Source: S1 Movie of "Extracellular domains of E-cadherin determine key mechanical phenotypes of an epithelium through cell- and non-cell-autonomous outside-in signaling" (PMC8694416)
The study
The authors express wild-type, chimeric (E-cadherin/cadherin-7) or mutant E-cadherin in S180 cells, a line with no cadherins of its own, and study cell-cell adhesion, cell mechanics and migration.

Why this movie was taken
Cadherins on facing cells can pair in two ways, as strand-swap dimers or as X-dimers. Each mutant blocks one of these. Left panel (a): S180 cells stably expressing full-length E-cadherin W2A, strand-swap incompetent. Right panel (b): S180 cells expressing E-cadherin K14E, X-dimer incompetent. Both lines are grown as 2D cultures and were sorted for moderate expression. Green is most likely eGFP fused to the cadherin C-terminus, as in the other constructs, so it shows where the mutant cadherin is. The caption gives 6 h of imaging, one image every 20 min, played at 4 frames per second; the file seems to hold more distinct frames than that, so the interval is uncertain. No clock is printed. Scale bar 15 µm.

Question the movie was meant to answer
How do cells expressing each mutant, and the contacts between them, behave over time?

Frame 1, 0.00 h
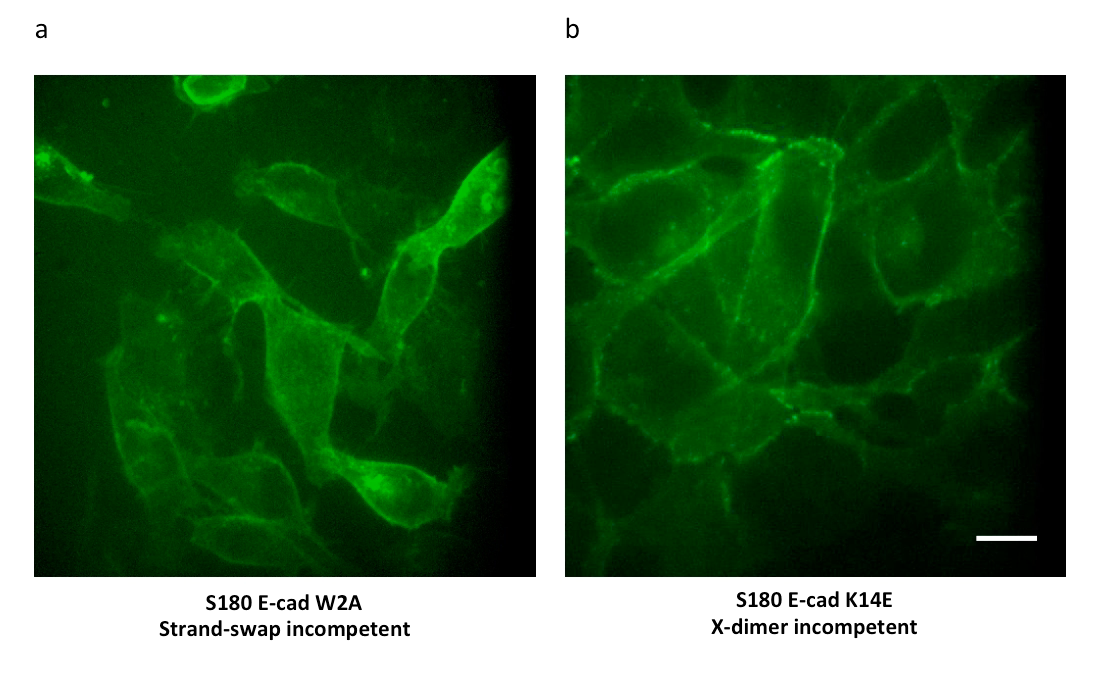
Cell-cell adhesion here depends on the introduced E-cadherin, because S180 sarcoma cells have no cadherins of their own. From other work, E-cadherins on facing cells first meet as an X-dimer, held near the EC1-EC2 junction, then exchange their N-terminal strands, each docking Trp2 into its partner's pocket. Inside the cell, catenins couple the bound cadherin to actin. W2A removes the docking tryptophan, so pairing should stop at the weak X-dimer; K14E disrupts the X-dimer, leaving strand-swapping possible but slow to form and slow to come apart. The movie asks what each defect does to contact formation, stability and cell movement.

At the start, W2A cells look mesenchymal: they are spindle-shaped, separated by open gaps, and touch mostly at tips and thin processes. Their cadherin is spread over the cell surface and fine protrusions, with no clear build-up where cells meet, so it reaches the membrane but is probably not being trapped at contacts. K14E cells are broader and lie side by side, with cadherin concentrated in lines and puncta along shared borders, suggesting that strand-swapped bonds have accumulated there. Cell density also differs between these two single fields, and overlapping membranes can brighten a border, so stability must be judged over time.

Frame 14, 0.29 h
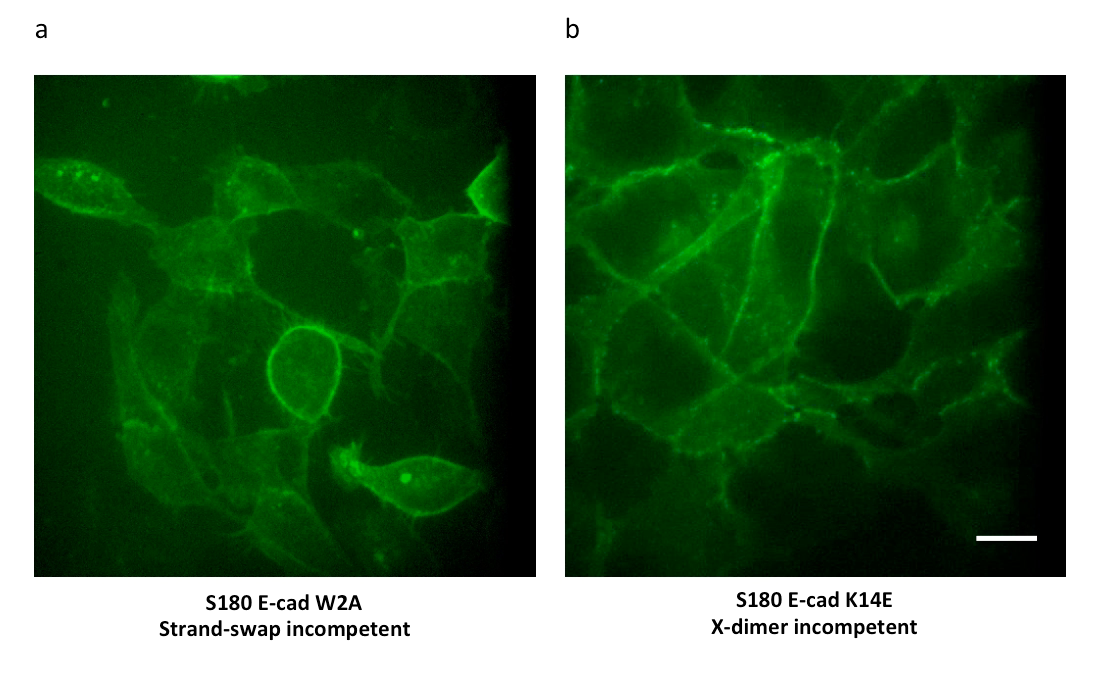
The W2A cells are making and breaking contacts without holding one another in place. The central cell and the one below it part at their tips, leaving fine filaments at the gap. The strongly expressing cell at the edge peels off its spindle-shaped neighbour, throws a process toward the upper cells and then withdraws largely out of view, while that neighbour broadens until its corner touches the edge cell again. Other W2A cells meet above, but cadherin builds up little there. This fits X-dimers that release before enough bonds accumulate, although motile S180 cells could also pull apart weak contacts.

The central W2A cell then rounds up, probably for mitosis, as its cortex tightens and substrate adhesions loosen, with thin processes still attached. Its bright rim is mostly membrane seen edge-on, not cadherin recruited to a contact.

K14E cells keep nearly the same neighbours, and cadherin becomes a clearer line along one side of the elongated central cell, consistent with persistent strand-swapped bonds. The panels advance alternately at the same pace; here the W2A cells have had two image steps and the K14E cells one.

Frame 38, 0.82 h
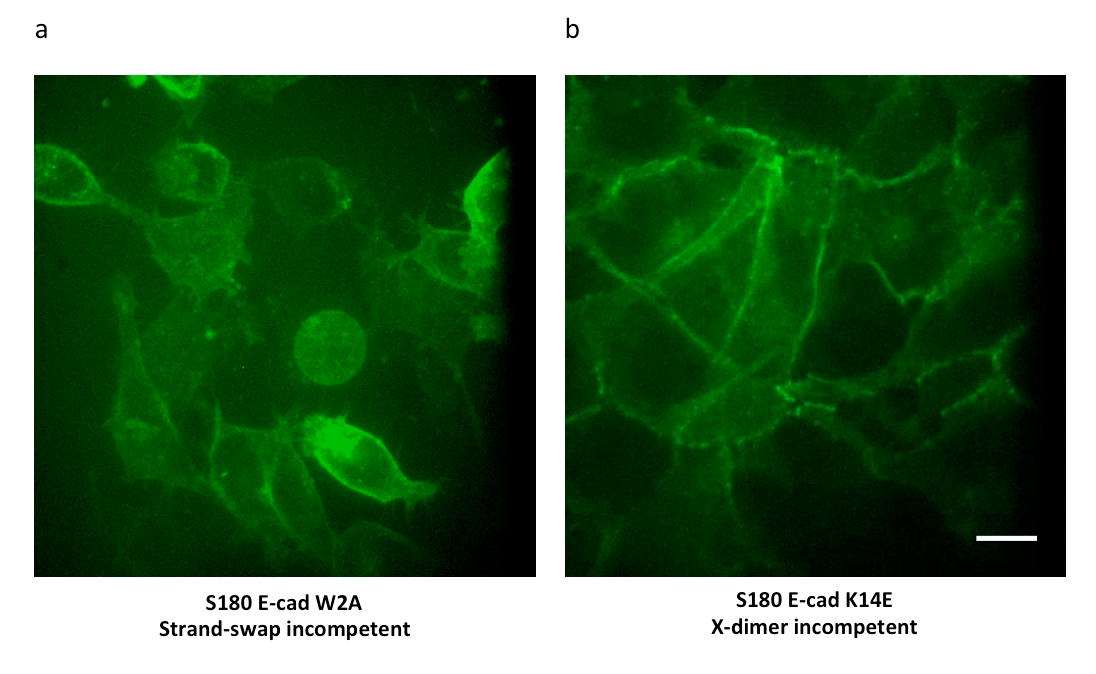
The W2A cells keep rearranging their neighbours, so their X-dimer contacts are not anchoring them. The strongly expressing spindle cell pushes a broad ruffled front up to the cluster beside it. The bright signal fills that front instead of forming a line at the contact, so it probably reflects folded membrane and a local cadherin pool. At the edge, another bright cell spreads against a neighbour that narrows and grows spiky, while a faint cell above draws in its tapered end, widening the gap.

The rounded W2A cell has lost its visible processes and is now an isolated smooth disc. Its rim has vanished too, probably because focus now grazes its surface, which supports reading the rim as edge-on membrane. No furrow is visible, so mitosis remains likely but unproven.

K14E cells keep their partners. Cadherin lines along the elongated cell persist and some borders look more continuous, while one short contact bends without breaking. Strand-swapped bonds therefore seem to hold while cells shift slightly, though crowding could also restrain them.

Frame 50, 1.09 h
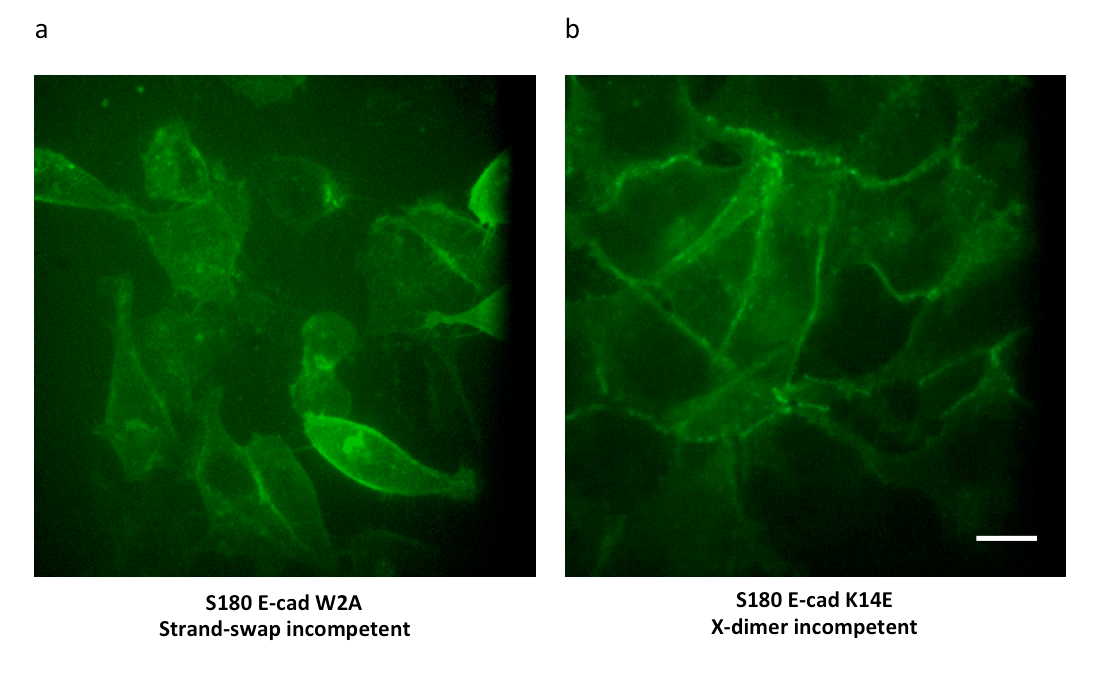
The rounded W2A cell is dividing, which confirms the suspected mitosis: two lobes now sit joined at a narrow waist, so an actomyosin ring has probably pinched the cortex. The bright patch at the waist is probably membrane crowded into the furrow or bridge, not evidence of new adhesion between daughters. The lower lobe lies against the strongly expressing spindle cell, without a distinct cadherin line between them.

That spindle cell has withdrawn its ruffled front and become smooth-edged, opening a gap from the cluster it had reached; its contact did not hold. At the field edge, the bright cell also pulls back, leaving thin fibres toward a spreading neighbour. W2A cells are not wholly without border signal, however: two cells in the lower cluster keep a line between them, from either weak X-dimer accumulation or overlapping membranes.

K14E cells keep their neighbours and their cadherin-rich borders, with only slight shifts, consistent with slowly dissociating strand-swapped bonds.

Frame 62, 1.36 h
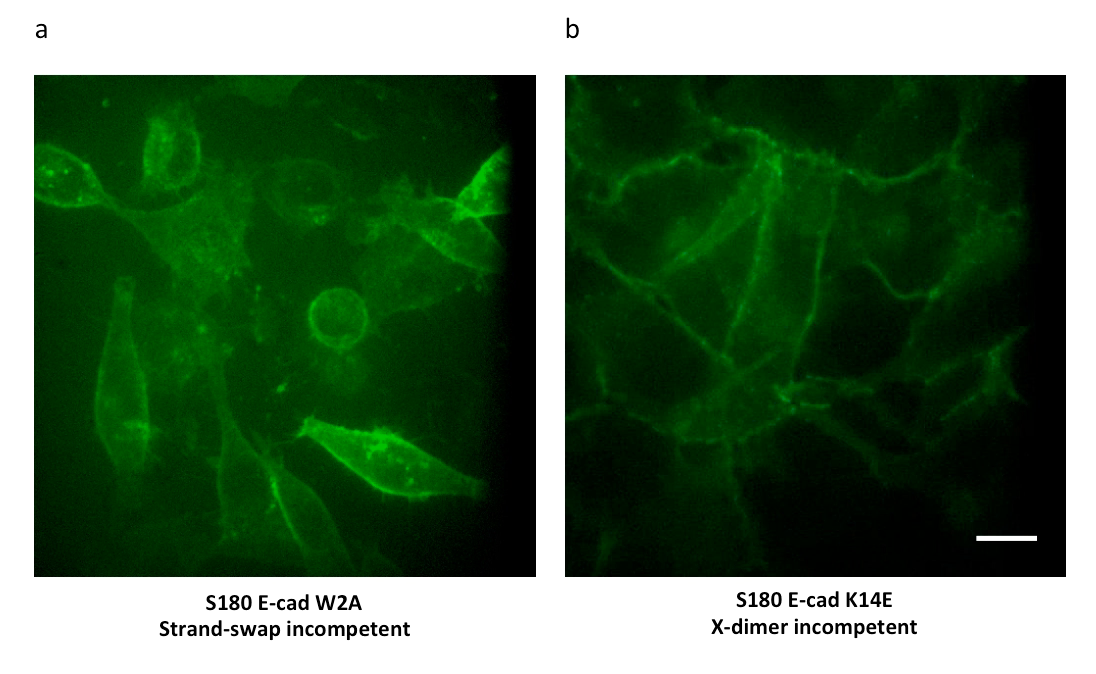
W2A cells are still rearranging their neighbours. The cell above the broad, flattened one contracts and opens a gap from it, while the bright cell at the field edge extends across the right-hand cluster. The signal where they cross could be overlapping membrane as easily as trapped cadherin. The strongly expressing spindle cell has lost its contact with the lower lobe of the dividing cell and now ends in a spiky tip. Its interior puncta are probably cadherin in transport or endocytic vesicles. The line between two lower-cluster cells persists, so some W2A contacts outlast this interval despite the missing strand swap.

One lobe of the dividing cell is now a smooth ball with a sharp rim, about 15 µm across against 18.5 µm before cleavage. That is roughly half the volume, as expected for one daughter. The faint haze beside it is probably the other daughter, out of focus.

K14E cells keep the same partners and cadherin-rich borders. Their whole field loses about a third of its signal in one step, including the dark areas between borders, so this is an imaging change rather than junction loss.

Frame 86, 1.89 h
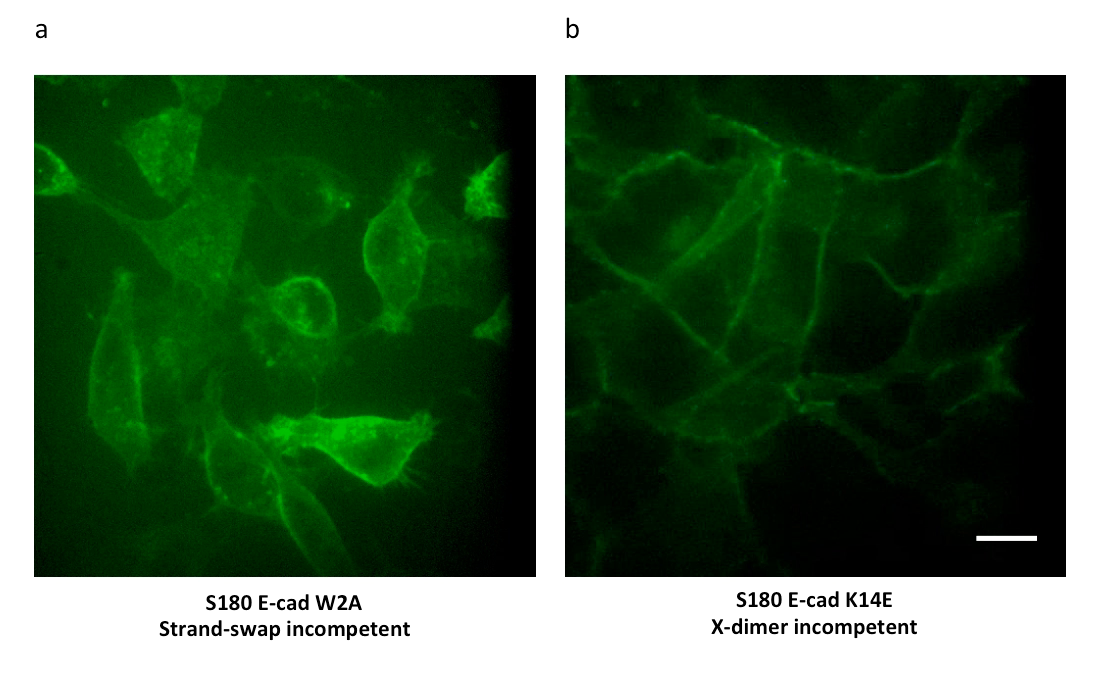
The W2A cells part from some neighbours while reaching for others. In the right-hand cluster, the cell crossed by the bright edge cell first broadens while still joined to it by a bright tip. It then narrows into a two-ended spindle, and the edge cell is left as a separate spiky tuft. The crossing signal was therefore probably overlapping membrane or weak X-dimer bonding, not a stable junction.

The strongly expressing cell polarises toward the lower cluster. Its ruffled front, probably actin-driven, reaches the nearest cell while its far end shortens, leaving short fibres. The older line between two cluster cells fades, though they remain side by side.

The round daughter becomes teardrop-shaped beside a spread, speckled patch. It is probably re-attaching after division, but the patch could be its own lamella, its sister flattening onto the substrate, or a neighbour.

K14E cells keep their partners. Their borders bend slightly without parting, consistent with long-lived strand-swapped bonds, although crowding could contribute.

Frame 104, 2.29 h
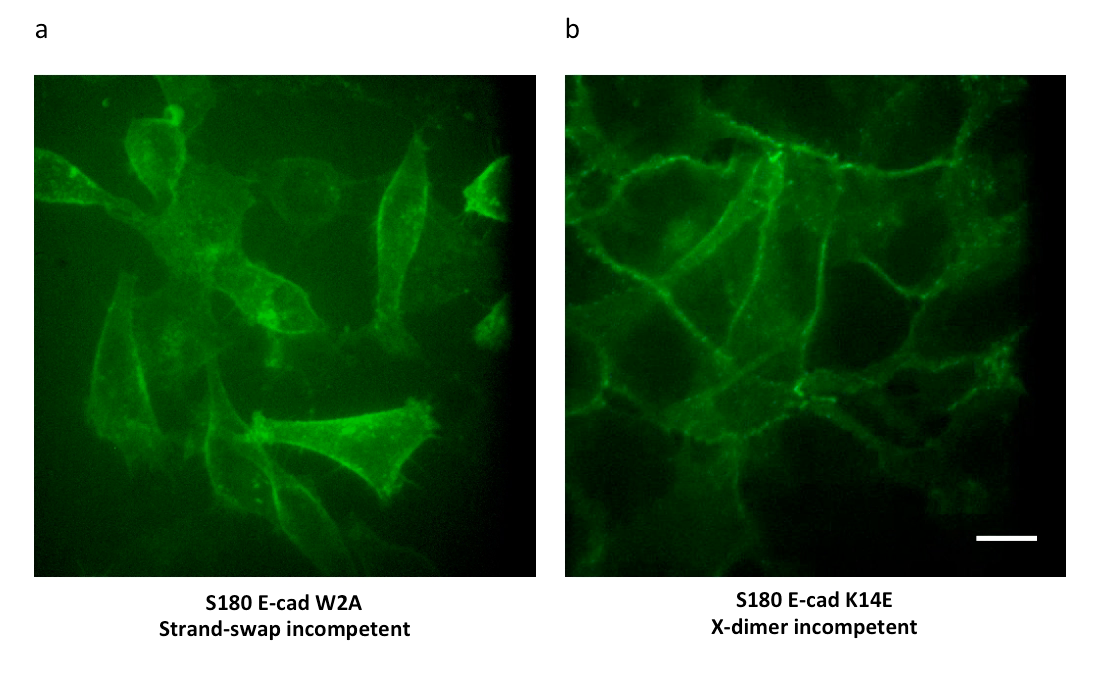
The W2A cells are making new contacts as readily as they lose old ones, so blocking the strand swap has not prevented them from meeting. The round daughter gives way to an elongated body whose inner end meets or overlaps the broad, flattened cell, with a small bright spot nearby. It has re-attached to the substrate. A clear cell outline fills only the body's outer end, so both daughters may lie in it, one partly over the other, although a single spreading cell is still possible. The cell above and the one at the edge also press against the flattened cell.

The strongly expressing cell reverses its polarity: the front facing the lower cluster shrinks to a narrow, bright tip still touching its neighbour, while the opposite end fans out with spikes. The tip may be held by weak X-dimers or just be a trailing tail. The line between the two lower-cluster cells is clear again, so its earlier fading was not lasting loss.

K14E cells keep the same borders. Their signal recovers overall, which favours focus over bleaching for the earlier dimming and is not evidence of junction strengthening.

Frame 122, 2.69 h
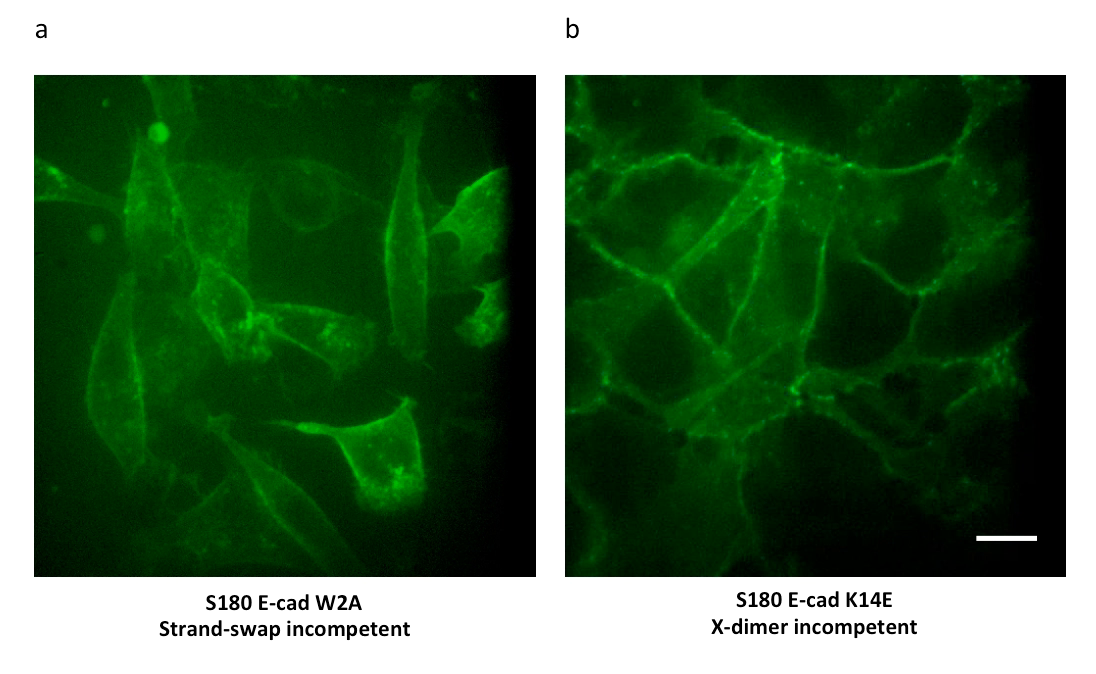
The strongly expressing W2A cell crawls away from the lower cluster, and its contact gives way. Its narrow tip comes free, draws out into a thin tail and shortens toward the body, while the opposite end stays broad and gathers cadherin puncta, perhaps endocytic vesicles or ruffles. The tip was therefore mainly a trailing tail, and any X-dimers there could not resist its retraction.

The re-attached body resolves into two outlined cells that meet at a bright, ruffled spot and then spread away from each other. They are probably the two daughters of the earlier division, although an overlapping neighbour is still possible. The spot could be a bridge remnant or folded membrane as well as trapped cadherin. The rounded cell above elongates along the flattened cell toward this pair, and the edge cell extends a front to the upper spindle cell, so new contacts keep forming.

K14E cells keep their partners and cadherin-lined borders with only slight bending, as expected if strand-swapped bonds release slowly.

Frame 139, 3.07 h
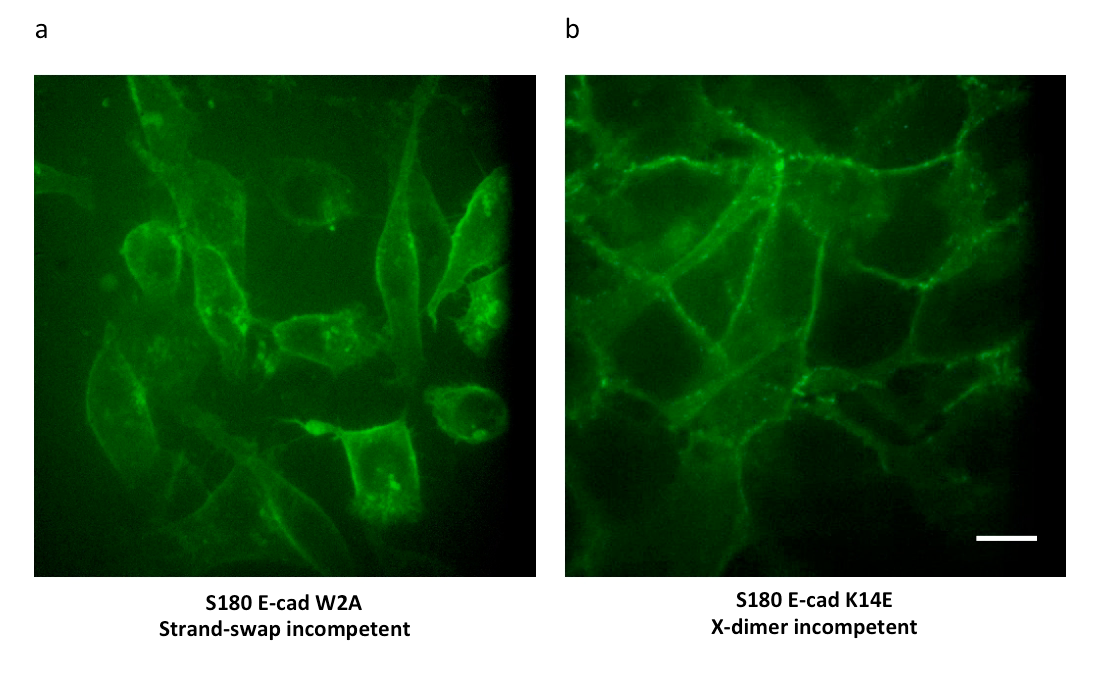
The W2A pair separates further, so the bright spot between the probable daughters did not become a stable junction. The two bodies now face each other across a gap, joined by only a faint strand, with puncta left between them. These are probably bridge remnants or torn retraction fibres, though cadherin left on such fibres would look similar. The right-hand cell's far end meanwhile reaches the base of the upper spindle cell, again without a cadherin line.

Beside the left-hand cell, a rounded cell now presses close. It is probably the elongated cell from above, which has contracted. The edge cell has pulled its front off the spindle and drawn out a pointed tail, so that new contact was also brief. A speckled cell has entered from the side. The strongly expressing cell's tail swells into a bulb on a thin neck, consistent with rear retraction.

K14E cells stay joined, but one outline is being redrawn. The upper part of the elongated cell's side border has faded, and an oblique cadherin line begins to show across its upper end. The neighbour above may be displacing or overlapping that end, so strand-swapped contacts can move without a gap opening, whereas W2A cells part.

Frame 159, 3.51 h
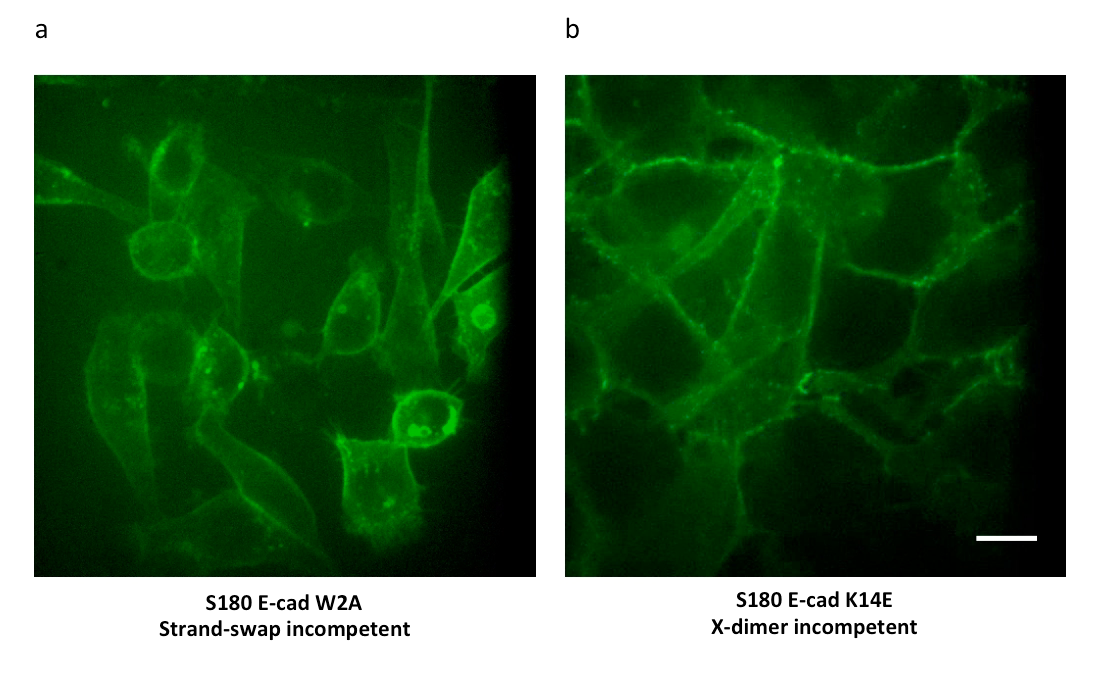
The W2A cells keep forming new contacts, but still without building a cadherin-rich border. The strongly expressing cell takes in its bulbous tail, completing rear retraction. The speckled newcomer, now rounder and brighter, first links to that cell's corner by a thin process and then draws up against its edge. The membrane where they meet is no brighter than the newcomer's free rim, so X-dimers may help them touch, but no clear cadherin accumulation follows. The newcomer's bright internal patches are probably vesicles or folded membrane.

The left probable daughter contracts, then becomes angular as a lower-cluster cell extends a tapered tip to it. The right one leans against the upper spindle cell, then turns to lie alongside it, trailing a thin process toward the gap. The puncta left in that gap persist, which favours bridge or fibre remnants over a working junction.

K14E cells keep their partners and cadherin lines with little movement, again consistent with slowly releasing strand-swapped bonds, though crowding may contribute.

